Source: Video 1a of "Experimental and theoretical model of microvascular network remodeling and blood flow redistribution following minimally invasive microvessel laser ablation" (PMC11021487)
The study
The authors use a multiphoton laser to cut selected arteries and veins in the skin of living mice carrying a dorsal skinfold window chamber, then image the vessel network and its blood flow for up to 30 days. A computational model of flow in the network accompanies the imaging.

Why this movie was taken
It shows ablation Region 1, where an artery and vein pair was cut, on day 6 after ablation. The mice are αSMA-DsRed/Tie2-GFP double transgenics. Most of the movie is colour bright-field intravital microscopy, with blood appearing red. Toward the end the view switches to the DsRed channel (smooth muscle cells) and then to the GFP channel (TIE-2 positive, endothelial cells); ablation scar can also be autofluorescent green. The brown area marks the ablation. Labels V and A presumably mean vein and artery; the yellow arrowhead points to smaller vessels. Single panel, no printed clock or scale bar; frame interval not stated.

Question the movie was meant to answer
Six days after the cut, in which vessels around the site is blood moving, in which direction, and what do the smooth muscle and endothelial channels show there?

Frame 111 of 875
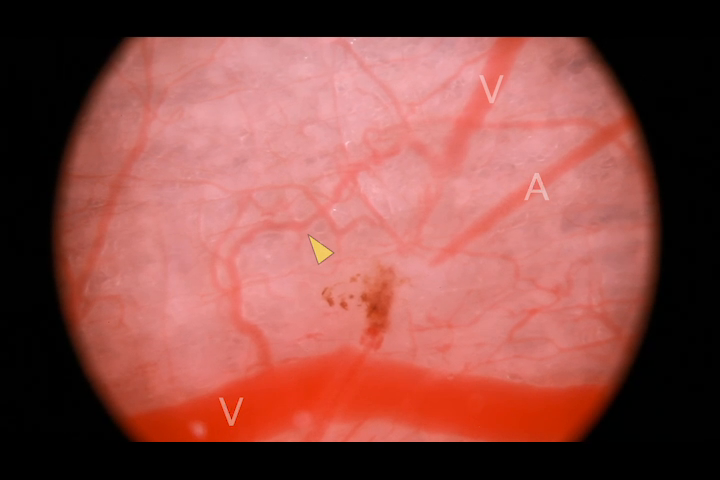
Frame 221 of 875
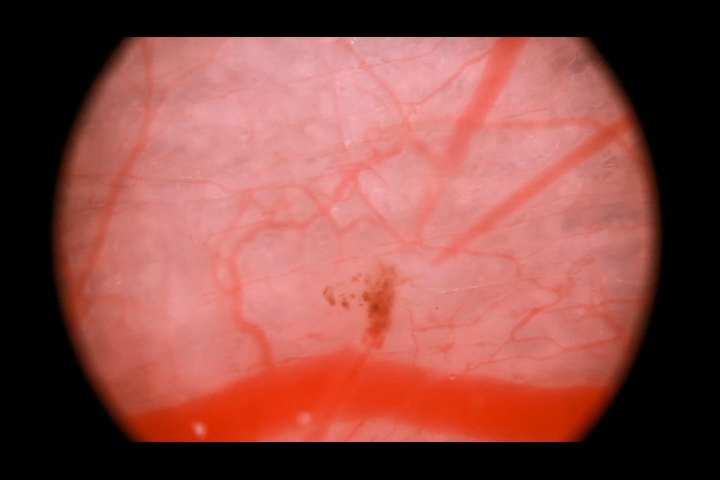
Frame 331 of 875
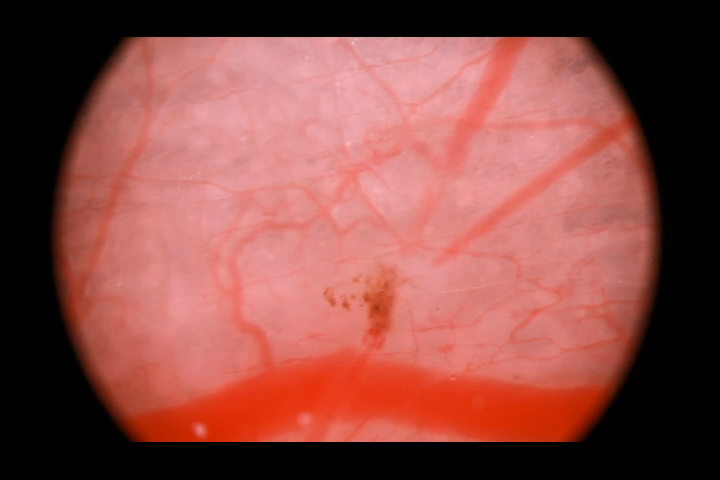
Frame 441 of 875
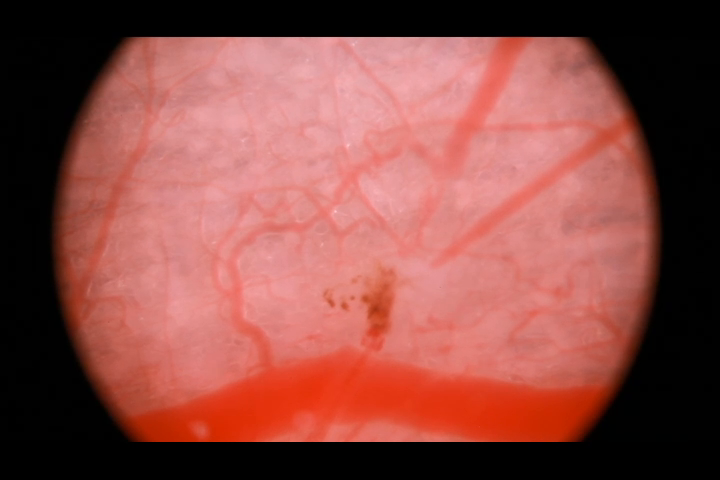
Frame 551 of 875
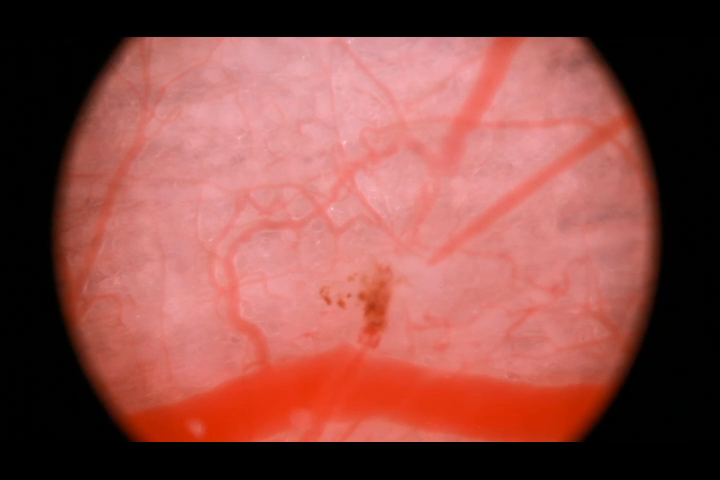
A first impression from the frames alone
A full-calibre, muscle-coated artery flows toward a cut end with only a slender resolved outlet. Seen: red-cell bands move down the artery to its tip through bright field, and faint patterns still drift that way in GFP. The artery stays broad with parallel αSMA-positive edges almost to the tip, yet the only coated vessel running into the tip is much thinner. Established: a segment losing flow usually narrows over days, and volume flow must be conserved. Inference: the slender arteriole runs much faster than the artery, or the flow is shared by unseen branches, or the artery has not yet narrowed. Sustained reversed flow may keep the trunk open and muscled until it can be reconnected. The background gives no role for such a stump.

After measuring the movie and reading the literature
Cut artery stays open, feeding an old side-branch
Six days after an artery is cut, blood from neighbouring vessels runs backwards down its severed far part and probably leaves through a thinner side-branch that was there before the cut; the paper already reports the reversal, the rerouted supply and the wider artery.

Two tests the claim needs are missing: flow in the thin outlet could not be measured, and nothing here blocks the flow to see whether the trunk then narrows. What follows concerns one stump in one mouse.

When an artery is cut, its far part can still fill from neighbouring arteries. The first reader saw a broad, muscle-coated artery carrying blood to a cut end with a thin vessel to leave by, and asked how it stays open.

The flow is real. With drift removed, bands of red cells run from field edge to tip at 2.2-2.8 px per kept frame in most in-focus bright field, far above shuffled controls; some early windows fit near zero. GFP is too weak to confirm it alone. The trunk's red column is 14-15 px wide, αSMA walls about 19 px apart, tapering near the tip; the slender coated vessel is about half as wide. Speed rises towards the taper, arguing against large upstream loss. Other exits exist: a narrow vessel crosses or joins at the tip and two branches meet the trunk near the field edge. Injected motion in the slender vessel was missed, so its null means nothing.

The paper largely explains the puzzle. Fig. 1 shows coated side-branches, already much thinner than the trunk, before the cut; afterwards one sits exactly at the distal cut end. OCT just after ablation and on day 2 shows the artery turning into that branch. The artery, segment #9 by its position, is plotted at about +45% on days 2 and 6, and the text credits collateral and reversed flow, though it also says ablated segments were generally narrower at day 6. The caption gives the reversal and its destination; the Discussion says reversals can maintain distal vessels, probably through shear adaptation, which it did not study.

Is flow needed for the coat? The one stagnant artery, in 3a, gives no coherent motion on its axis while its neighbour does, yet both keep αSMA-lined walls. Low contrast, a nearby vein and unknown starting calibre limit this: it weakens a strict requirement, not a contribution. Reversed arteries were tracked in both other day-6 regions, 2a and 3a, but 2a runs away from its stump. The Region 1 branch is visible in 3 of 3 later movies.

Inferred, not shown: that the branch takes most of the flow, several-fold faster, and that flow sustains calibre. Nearest outside result: rat pial arteries past a ligation run backwards for hours (PMC7067739). Figs 3, 4, 8 and 9 were not opened. The finding is in the source paper; only the flow balance at the stump is left.

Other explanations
1. Trunk has not yet narrowed. Against: #9 about +45% at days 2 and 6; sTable 2 mouse E arterial means positive at day 6 in all three zones. For: text on reduced segments at day 6. 0.1 for this artery. 
2. Most flow leaves well upstream. For: two branches near the field edge, directions untracked. Against: speed does not fall along the trunk and rises to the taper. 0.1. 
3. Unresolved deep or capillary outlet at the tip takes an appreciable share. For: a vessel crosses or joins there; authors say many microvessels were unresolved. 0.35; compatible with the best explanation. 
4. Flow is strictly required for an open, coated stump at day 6. Against, 1 of 1: the 3a upper artery, called stagnant by the authors, gives |v|<=1.5 px, r<=0.12 at offsets +6 and +12, while its neighbour gives 5.75-6.25 px; its αSMA walls are roughly 30-40 px apart versus 44 px. Caveats: low contrast could hide slow flow; at offsets -12 to -30, towards the adjacent vein, motion of 4-7 px appears at r 0.10-0.18; several αSMA peaks make the wall spacing uncertain; pre-cut calibre unknown. 0.2. 
5. Drift or compression mimics flow. Against: registration, oblique bands, time-shuffle null. 0.02.

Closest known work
Nearest: PMC11021487 (source, opened): same artery, reversed flow, widening and the maintenance idea. Left over: only the narrow outlet and its unmeasured flow balance. PMC10775362 (its preprint, passages opened): same Discussion sentence on reversal maintaining distal vessels. PMC7067739 (passages opened): rat distal middle cerebral artery ligation, retrograde flow in distal segments, red-cell velocity near baseline in young rats over 4.5 h, vessels narrowing to about 80%; same retrograde perfusion past a block, differs in organ, hours rather than days, and narrowing rather than widening. Other hits (for example PMC8980479 on pial collaterals) seen only as openings.

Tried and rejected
Velocity in the slender vessel, top branch, tip vessel and kinked network: mostly near 0 (tip vessel once -1.5 px, r 0.14), not interpretable; for the slender vessel injected motion was missed too. Tip-to-outlet lags: inconsistent, and the 60 px trunk control also gave implausible lags, so the method is discarded. GFP velocity: weak. 3a mid-right artery: no reliable fit, r<=0.06. First 3a upper-artery path was off axis; repeated across offsets. Calibre script crashed once. sTables do not list this segment. No micrometres or seconds: no clock or scale bar.

